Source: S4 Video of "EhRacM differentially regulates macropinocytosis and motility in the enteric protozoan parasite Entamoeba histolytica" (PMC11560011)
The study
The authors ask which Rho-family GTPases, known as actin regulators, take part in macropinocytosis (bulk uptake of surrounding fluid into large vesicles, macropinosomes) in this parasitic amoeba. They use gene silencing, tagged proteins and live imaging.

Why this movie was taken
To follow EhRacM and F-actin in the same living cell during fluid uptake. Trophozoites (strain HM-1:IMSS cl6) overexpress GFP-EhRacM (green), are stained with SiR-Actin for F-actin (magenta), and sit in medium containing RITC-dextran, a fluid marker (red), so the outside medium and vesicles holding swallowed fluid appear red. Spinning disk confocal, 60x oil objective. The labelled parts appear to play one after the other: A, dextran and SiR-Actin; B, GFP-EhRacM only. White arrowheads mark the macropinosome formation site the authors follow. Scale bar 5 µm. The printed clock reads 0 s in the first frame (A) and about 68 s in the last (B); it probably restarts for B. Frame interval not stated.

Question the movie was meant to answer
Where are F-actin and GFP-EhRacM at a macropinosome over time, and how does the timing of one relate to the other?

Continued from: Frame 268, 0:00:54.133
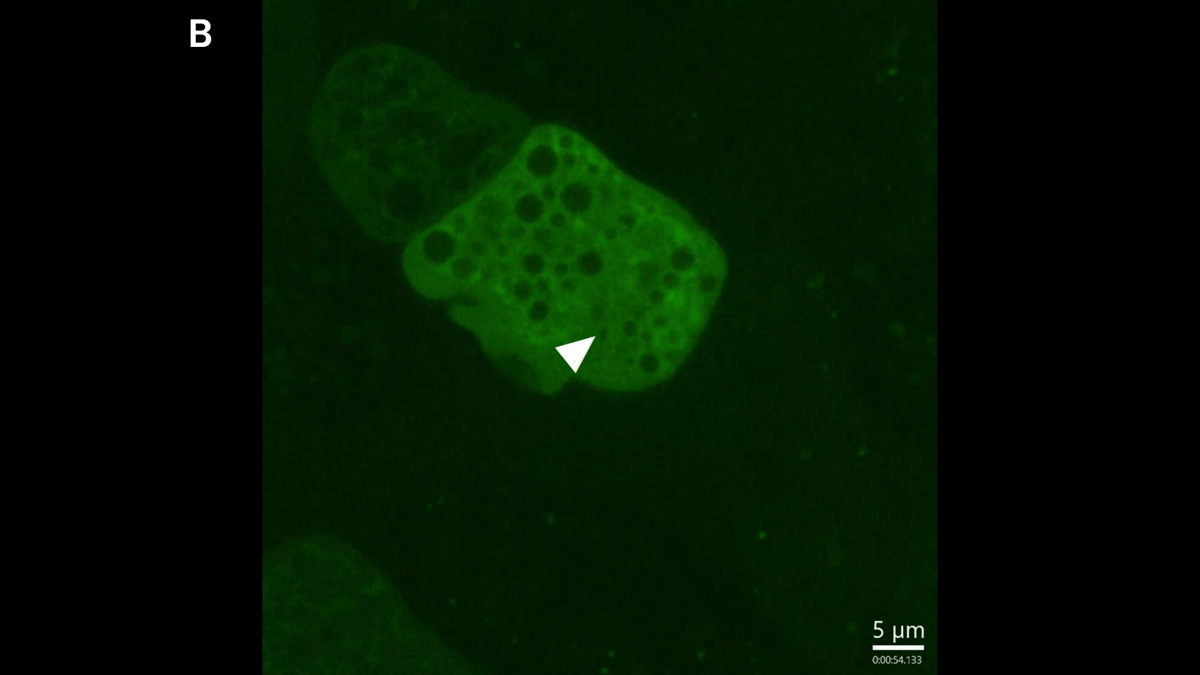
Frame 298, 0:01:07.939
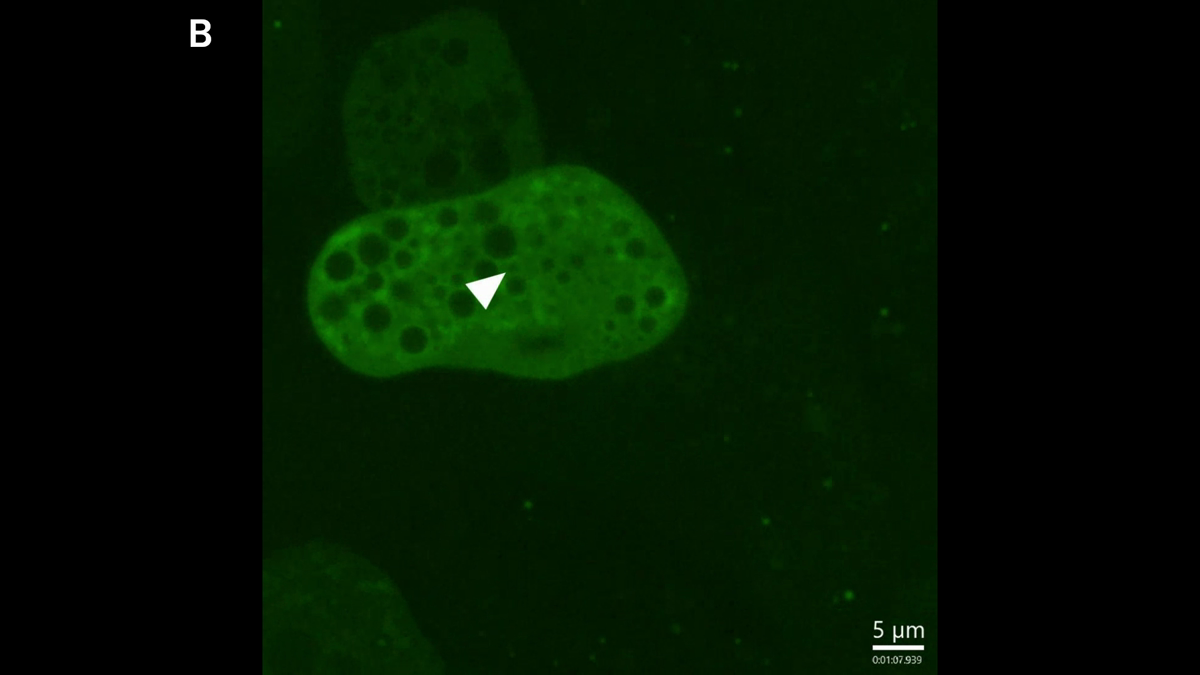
The arrowed macropinosome apparently moves inward without gathering a visible EhRacM coat. The small lumen that left the actin cuff is excluded from EhRacM and can be followed from 54 s until it fades among other vesicles at 66–68 s. Around it EhRacM rises smoothly to the level of the nearby cytoplasm, with no rim more than a few per cent brighter, including after 58 s when actin had been left behind. The only change is that the slight EhRacM depletion of the actin zone is gone. So neither coat assembly nor release brings visible bulk recruitment within about 10 s. Later work reports that tagged EhRacM mainly reaches macropinosomes after their actin coat dissociates (PMC13327543). This movie is compatible with that order but does not show the arrival; a thin or later ring on a vesicle about 1 µm across could be hidden by overexpressed cytosolic protein.

The cortex takes another gulp. The ragged lobes smooth over by 58–61 s, and a flattened pocket sharpens beneath the margin within smooth, organelle-poor cytoplasm, where part A showed a growing actin cuff. EhRacM again forms no rim there. Mottled brighter signal along the inner border of this zone suggests organelles held back by actin.

The cell also elongates, carrying vesicles into the end beneath its neighbour. EhRacM patches there, including a broad half-ring beside a large vesicle at about 60 s, shift or vanish within seconds, fitting streaming cytoplasm or internal membranes squeezed between vesicles.

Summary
These amoebae drink by folding lobes around medium, sealing it in, enclosing the pocket in F-actin and then letting the vesicle escape inward. In the followed cell, two lobes closed around the arrowed pocket by about 8 s, and a neighbouring cleft became a second pocket by 15 s. F-actin on the arrowed pocket was barely detectable before closure, rose steadily from about 10 s, levelled off at 32–35 s and held until about 48 s, while the lumen shrank from view. An older vesicle beside it slid out through an opening in its own coat at 22–28 s, leaving the actin crescent to merge with the arrowed cuff. A small lumen left the arrowed cuff in the same way at 54–58 s and moved inward; its link to the earlier pocket crosses a gap of about 3 s. The same cortex kept gulping: another pocket sealed by 33 s, and a last one had its own cuff by 68 s.

In the replay of the same gulps, EhRacM stayed mostly cytosolic. It filled the lobes smoothly and was slightly depleted where F-actin was dense, without a clear rim at closure, coating or uncoating.

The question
The movie answers partly. F-actin timing is reasonably clear: very weak up to closure (8 s), rising from 10 s, at plateau from about 33 to 48 s, and left behind at 54–58 s, a coat of roughly 45 s. EhRacM is present around the macropinosome throughout, about 10% below the cytoplasmic level within the cuff and back to that level once the vesicle is out. I saw no enrichment at the cup, on the cuff or in the first 10 s after actin loss, on either the arrowed vesicle or the older one. Bulk EhRacM is therefore not with F-actin, but its arrival is not seen. Later work states that tagged EhRacM is mainly recruited after the actin coat dissociates (PMC13327543), an order this movie is compatible with but does not show on the followed vesicle. The bright strips between pockets (from 8 s) include one lying where F-actin is lowest, and are probably displaced cytoplasm or membrane. Overexpression, one focal plane and two vesicles leave a thin, short-lived or later membrane pool possible.

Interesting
1. Macropinosomes seem to leave their actin coat through an opening rather than dissolve it, and a left-behind coat adds to a neighbour's cuff. Fairly sure for the older vesicle, where the dextran passes out of the ring; moderately sure for the arrowed one. At least two other pockets also lost their lumens within actin haze. Fast volumetric imaging, with acute actin inhibition after sealing, would separate squeezing and escape from focus drift.

2. Several large vacuoles excluding EhRacM at 0 s, including the largest, hold little visible dextran; the largest stays at cytoplasmic dextran level for over 30 s. They may predate dextran addition or belong to a route that new fluid has not reached. Fairly sure of the mismatch. Dextran pulse-chase with endosomal markers would separate these.

3. At 46–50 s a bright EhRacM crescent curves along an uncoated, dextran-filled vesicle away from the gulping cortex. It could be recruitment to a mature macropinosome or internal membrane pressed against it. Low confidence, as it is one-sided and brief. Z-stacks with a membrane marker and a free-GFP control would decide.

4. At about 32–43 s a small vesicle near the side opposite the arrowhead holds EhRacM-channel signal inside its dark lumen, at the position of a compact SiR-Actin spot. It could be nested membrane, engulfed cytoplasm, overlap in depth or bleed-through. Low confidence in the cause, though the structure recurs over about 10 s. Z-stacks, single-dye controls and correlative electron microscopy would help.

